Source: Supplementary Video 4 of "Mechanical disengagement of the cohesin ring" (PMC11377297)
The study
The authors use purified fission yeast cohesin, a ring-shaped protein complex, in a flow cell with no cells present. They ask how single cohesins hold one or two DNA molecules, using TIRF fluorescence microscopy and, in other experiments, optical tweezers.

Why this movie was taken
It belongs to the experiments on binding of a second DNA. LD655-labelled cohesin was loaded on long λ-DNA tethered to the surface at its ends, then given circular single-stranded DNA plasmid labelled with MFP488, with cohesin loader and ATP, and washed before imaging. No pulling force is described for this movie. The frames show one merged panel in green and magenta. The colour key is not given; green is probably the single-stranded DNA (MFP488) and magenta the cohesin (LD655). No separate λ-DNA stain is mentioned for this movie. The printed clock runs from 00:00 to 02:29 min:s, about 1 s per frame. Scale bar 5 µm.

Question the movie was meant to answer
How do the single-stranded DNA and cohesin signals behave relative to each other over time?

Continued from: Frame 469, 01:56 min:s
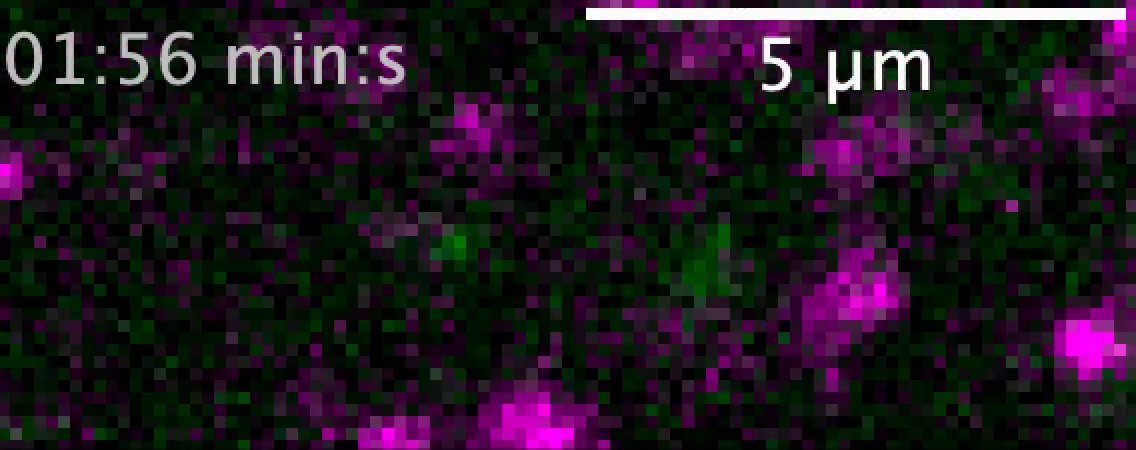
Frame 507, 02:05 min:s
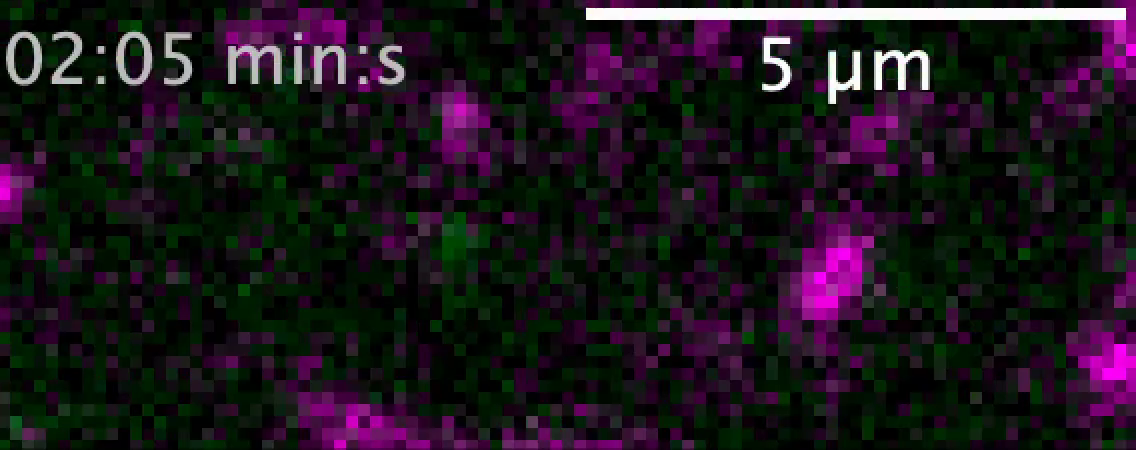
Cohesin stays at the former circle site, now about 19 s after the single-stranded DNA signal was lost, so its retention there does not require a visible second DNA. Its signal weakens at 01:57, is compact and brightest at 02:00, spreads into a dim patch at 02:04 and gathers again by 02:05, all within roughly 0.3 µm. Such quick recovery rules out permanent LD655 bleaching as the main cause of the dimming, and fits rings spreading and regrouping on slack λ-DNA or moving in depth.

No single-stranded DNA reappears with these rings, and the nearby haze has gone by 01:57. The case against blinking strengthens, which leaves escape, favoured by the circle's jump off its cohesin, or bleaching of MFP488. In earlier biochemistry, single-stranded second capture was labile until DNA synthesis made it double-stranded [PMC5786502], so spontaneous escape is plausible.

Elsewhere, one of two cohesin patches at the field border has faded into a thin line by 02:05, probably as rings dispersed. The faint neighbouring single-stranded DNA still stays put without clear cohesin.

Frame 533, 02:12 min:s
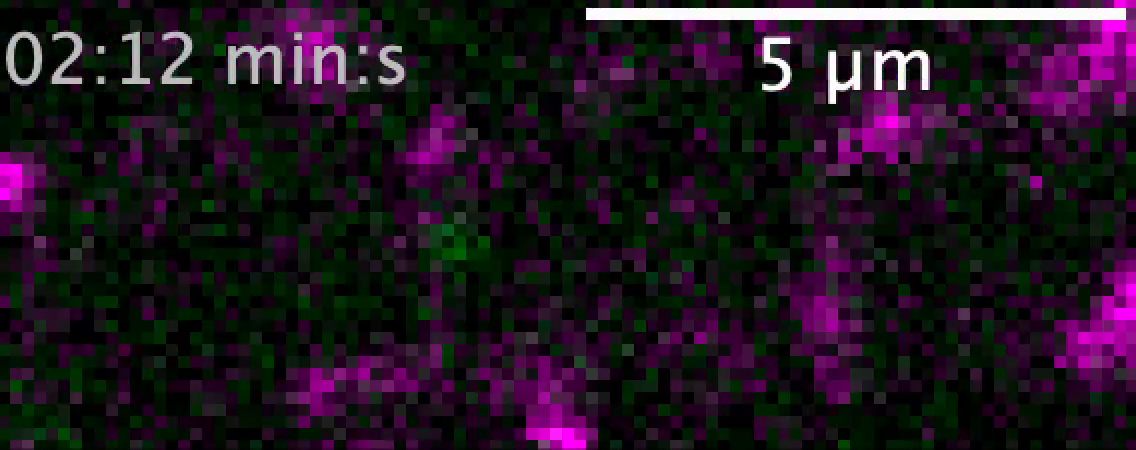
Cohesin at the former circle site spreads out again without leaving. Its compact signal dims at 02:06, broadens by 02:09, and by 02:12 is a weak streak about 1.5 µm long, while a neighbouring cohesin patch about 1.8 µm away brightens roughly in line with it. This is probably rings dispersing along the same slack λ-DNA, perhaps as it straightens; no ring can be followed between the two sites. Unloading or bleaching of some cohesin could contribute to the dimming. No single-stranded DNA has returned after at least 26 s, as expected if the circle escaped, though bleaching of MFP488 would also leave the site dark.

The cohesin patch that had thinned to a line at the field border is bright again by 02:06, so that dispersal was reversible. At the adjacent border, cohesin elongates and forms two lobes by 02:11. The faint single-stranded DNA now has cohesin close by at 02:11 and 02:12, but stays fixed while that cohesin changes shape, so this is proximity without evidence of capture.

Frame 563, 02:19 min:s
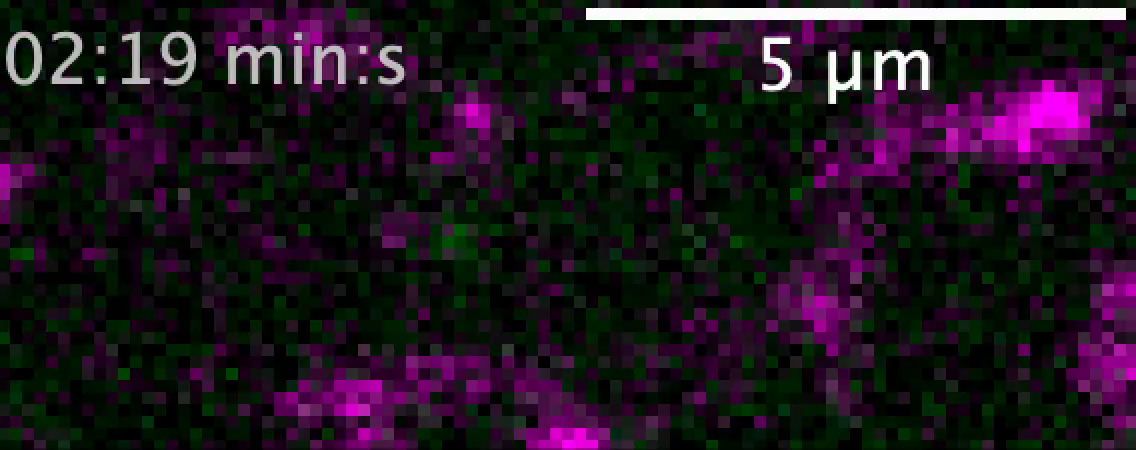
Cohesin near the former circle site redistributes along what is probably one continuous, slack λ-DNA. Between 02:13 and 02:15 the neighbouring cohesin patch lengthens into a line that almost joins the cohesin at the field border. By 02:19 the border signal is gone and a bright, compact cluster lies about 1 µm inward on that line, still joined by weaker signal to the former site. The change takes less than about 2 s, so border cohesin more likely moved inward together as the DNA swung or folded than loaded anew, although out-of-field rings could contribute.

At the former site, cohesin gathers at 02:13, dims at 02:15, partly recovers by 02:17 and is a weak patch by 02:19. The recovery argues against unloading as the main cause of the 02:12 dimming. No single-stranded DNA has returned after at least 33 s. The faint neighbouring single-stranded DNA stays fixed and fluctuates in brightness no more than before, while nearby cohesin moves independently.

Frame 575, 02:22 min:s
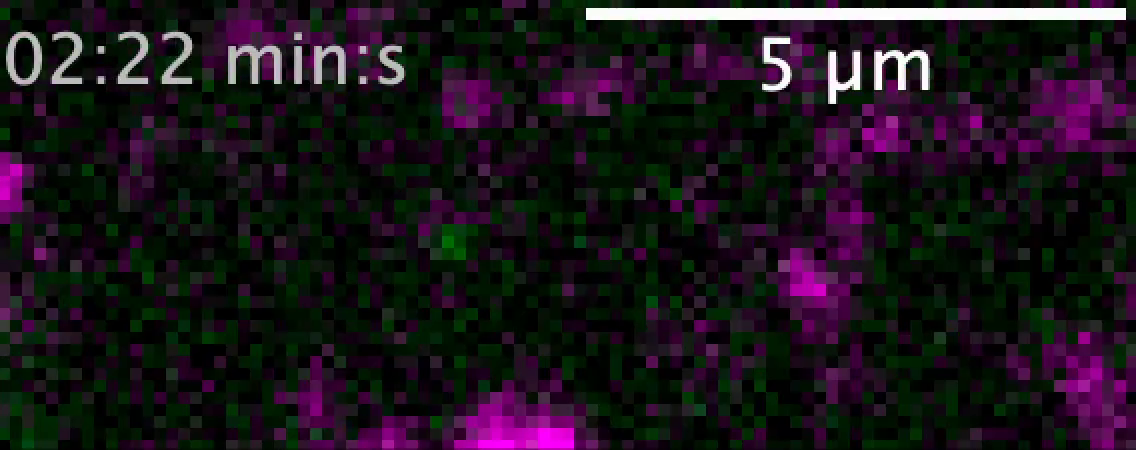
Cohesin on the slack λ-DNA disperses again. The compact cluster that formed by 02:19 stays bright and within about 0.3 µm through 02:21, then fades within about a second to a weak, spread patch, and the signal linking it to the former circle site breaks up. So sudden a loss across the whole cluster fits the DNA swinging out of the TIRF layer, or rings spreading apart, better than many rings unloading at once. Cohesin at the opposite field border does the reverse: its bent line breaks up as a bright patch builds by 02:21, probably as another stretch of DNA folds.

Cohesin at the former site stays within about 0.3 µm and is slightly more compact by 02:22, still without single-stranded DNA after at least 36 s. The faint, fixed single-stranded DNA keeps its usual brightness, so MFP488 there is not bleaching noticeably. Weak cohesin beside it comes and goes, with no shared movement to suggest capture.

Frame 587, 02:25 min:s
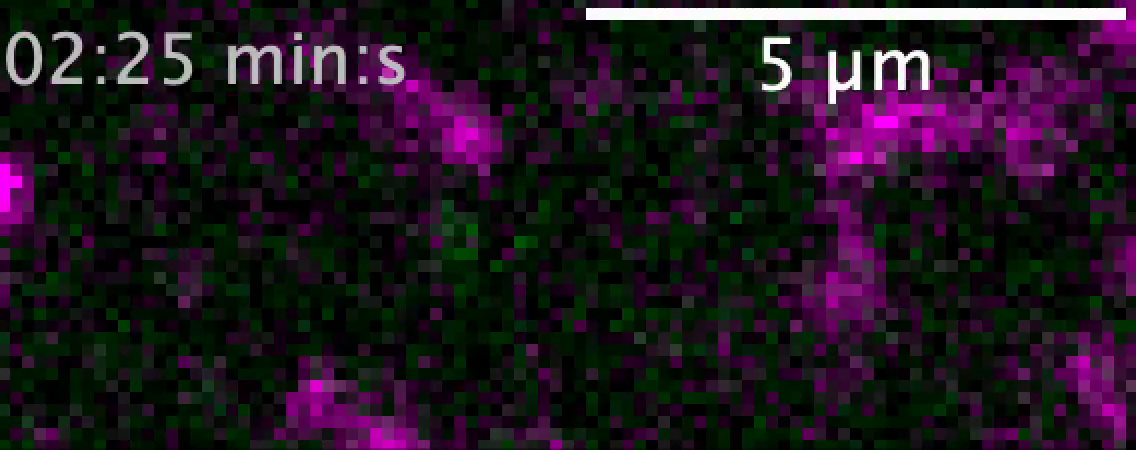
Cohesin on the slack λ-DNA gathers again after its sudden dispersal. The weak remnants of the cluster persist through 02:24, then brighten by 02:25 into a band about 1.5-2 µm long, which bends to meet a thinner line from the former circle site. Recovery within about 3 s argues against unloading as the main cause of the 02:22 fade, and fits the DNA returning to the TIRF layer or rings regrouping along it. The bent, continuous outline supports one λ-DNA carrying many rings, or λ-DNA that is itself visible in this channel; no ring can be followed between sites.

At the former site, cohesin stretches by 02:23 and is dimmer and more spread by 02:25, but has shifted only about 0.3 µm. No single-stranded DNA has returned after at least 39 s.

The bright patch at the opposite border has largely dispersed by 02:23, so that clustering was also reversible. The fixed single-stranded DNA nearly vanishes at 02:24 and is only a faint haze by 02:25; similar dips earlier in the movie recovered, so this is not evidence of bleaching. Cohesin brightening about 0.9 µm away shows no linkage to it.

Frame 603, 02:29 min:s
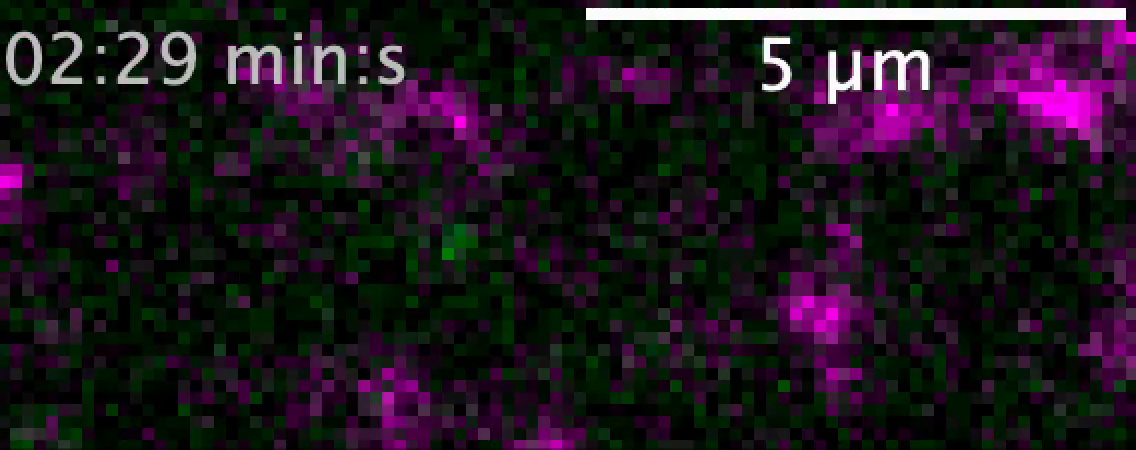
Cohesin at the former circle site is still there as the movie ends, and it spreads and regroups once more. Its signal weakens from 02:26, is very diffuse by 02:28, and is a compact, bright cluster at 02:29, about 0.3 µm from its 02:25 position. Over the same seconds the neighbouring band fades and divides, leaving a weaker patch and a bright cluster about 1.5 µm apart. This again fits many rings moving on one slack, fluctuating λ-DNA; recovery within about a second makes loss and reloading unlikely.

The fixed single-stranded DNA is compact again from 02:26, so its fade at 02:24 was not permanent. Cohesin about 1 µm away brightens at 02:28 and disperses without it.

Overall, circle and cohesin stayed close until about 01:43 and moved partly together, supporting second-DNA capture. The circle then moved off its cohesin at 01:44 and was lost by 01:46, most likely by escape. Cohesin remained for at least 43 s, and its average position and layout hardly differ from those before the loss, so its presence at this site does not depend on the circle.

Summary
Cohesin loaded on a first DNA can slide along it and, in earlier biochemistry, capture a second DNA if it is single-stranded [PMC5786502]. From 00:00 to 01:43, one single-stranded circle (assuming the likely marker assignment) stayed close to cohesin. It jittered by 0.2-0.4 µm and made larger excursions, from 00:51 to 01:06 and from 01:33 to 01:36, in which most of the cohesin lagged 0.5-0.75 µm behind before the two overlapped again. At 00:50 the circle almost vanished for a second, then returned. A faint single-stranded DNA spot elsewhere stayed fixed, arguing against stage drift. Other cohesin repeatedly spread into arches and threads, then gathered into patches, probably tracing slack λ-DNA. At 01:44 the circle jumped about 0.5 µm off its cohesin, was a faint streak at 01:45, and had gone by 01:46. It did not return. Cohesin remained near that site until 02:29, so its retention there did not require a visible second DNA.

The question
Largely answered for this one circle. The single-stranded DNA and cohesin signals stay associated for about 103 s, then part: the circle moves off and is lost within about 3 s while cohesin persists, as at 02:12 and 02:29. Their movement is only partly shared. Their positions correlate along the arch-to-circle thread (r about 0.6) but barely across it (r about 0.3). The separation at 01:44, the bright cohesin during the loss and the slow earlier fading (about a third in 100 s) favour escape over bleaching, and the authors' legend calls it spontaneous dissociation. Bleaching during a swing is not strictly excluded. The movie does not establish topological capture, show that one cohesin holds both DNAs, or separate sliding from swinging of λ-DNA. It also cannot confirm what the second channel reports: stained slack λ-DNA in another movie of this study forms similar arches and threads. If that channel shows λ-DNA, the circle left the λ-DNA and cohesin itself was not seen.

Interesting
First, cohesin at the circle rises and falls (00:27-00:31, 01:24-01:27) while the circle usually stays bright. A few rings may hold it while others visit or pass. Confidence is low to moderate, since blinking, DNA motion and the channel assignment could contribute. Sparse cohesin labelled in two colours on taut DNA would test this.

Second, cohesin patches form and disperse within seconds (01:28-01:31, 02:19-02:25), yet their average layout is nearly the same before and after the circle is lost. Folding of slack DNA between fixed attachment points is the likeliest cause, but transient cohesin-cohesin contacts are possible. Confidence in reversibility is high, in cause low. Imaging λ-DNA and cohesin in separate colours and stretching the DNA by flow would separate these.

Third, diffuse single-stranded DNA appears near cohesin (00:43, 00:56, 01:48) without lasting association. Capture may be inefficient, or need loader and ATP that the wash may have depleted. Confidence is low, as some haze may be background. Adding circles with or without loader and ATP during imaging, and counting captures, would test it.

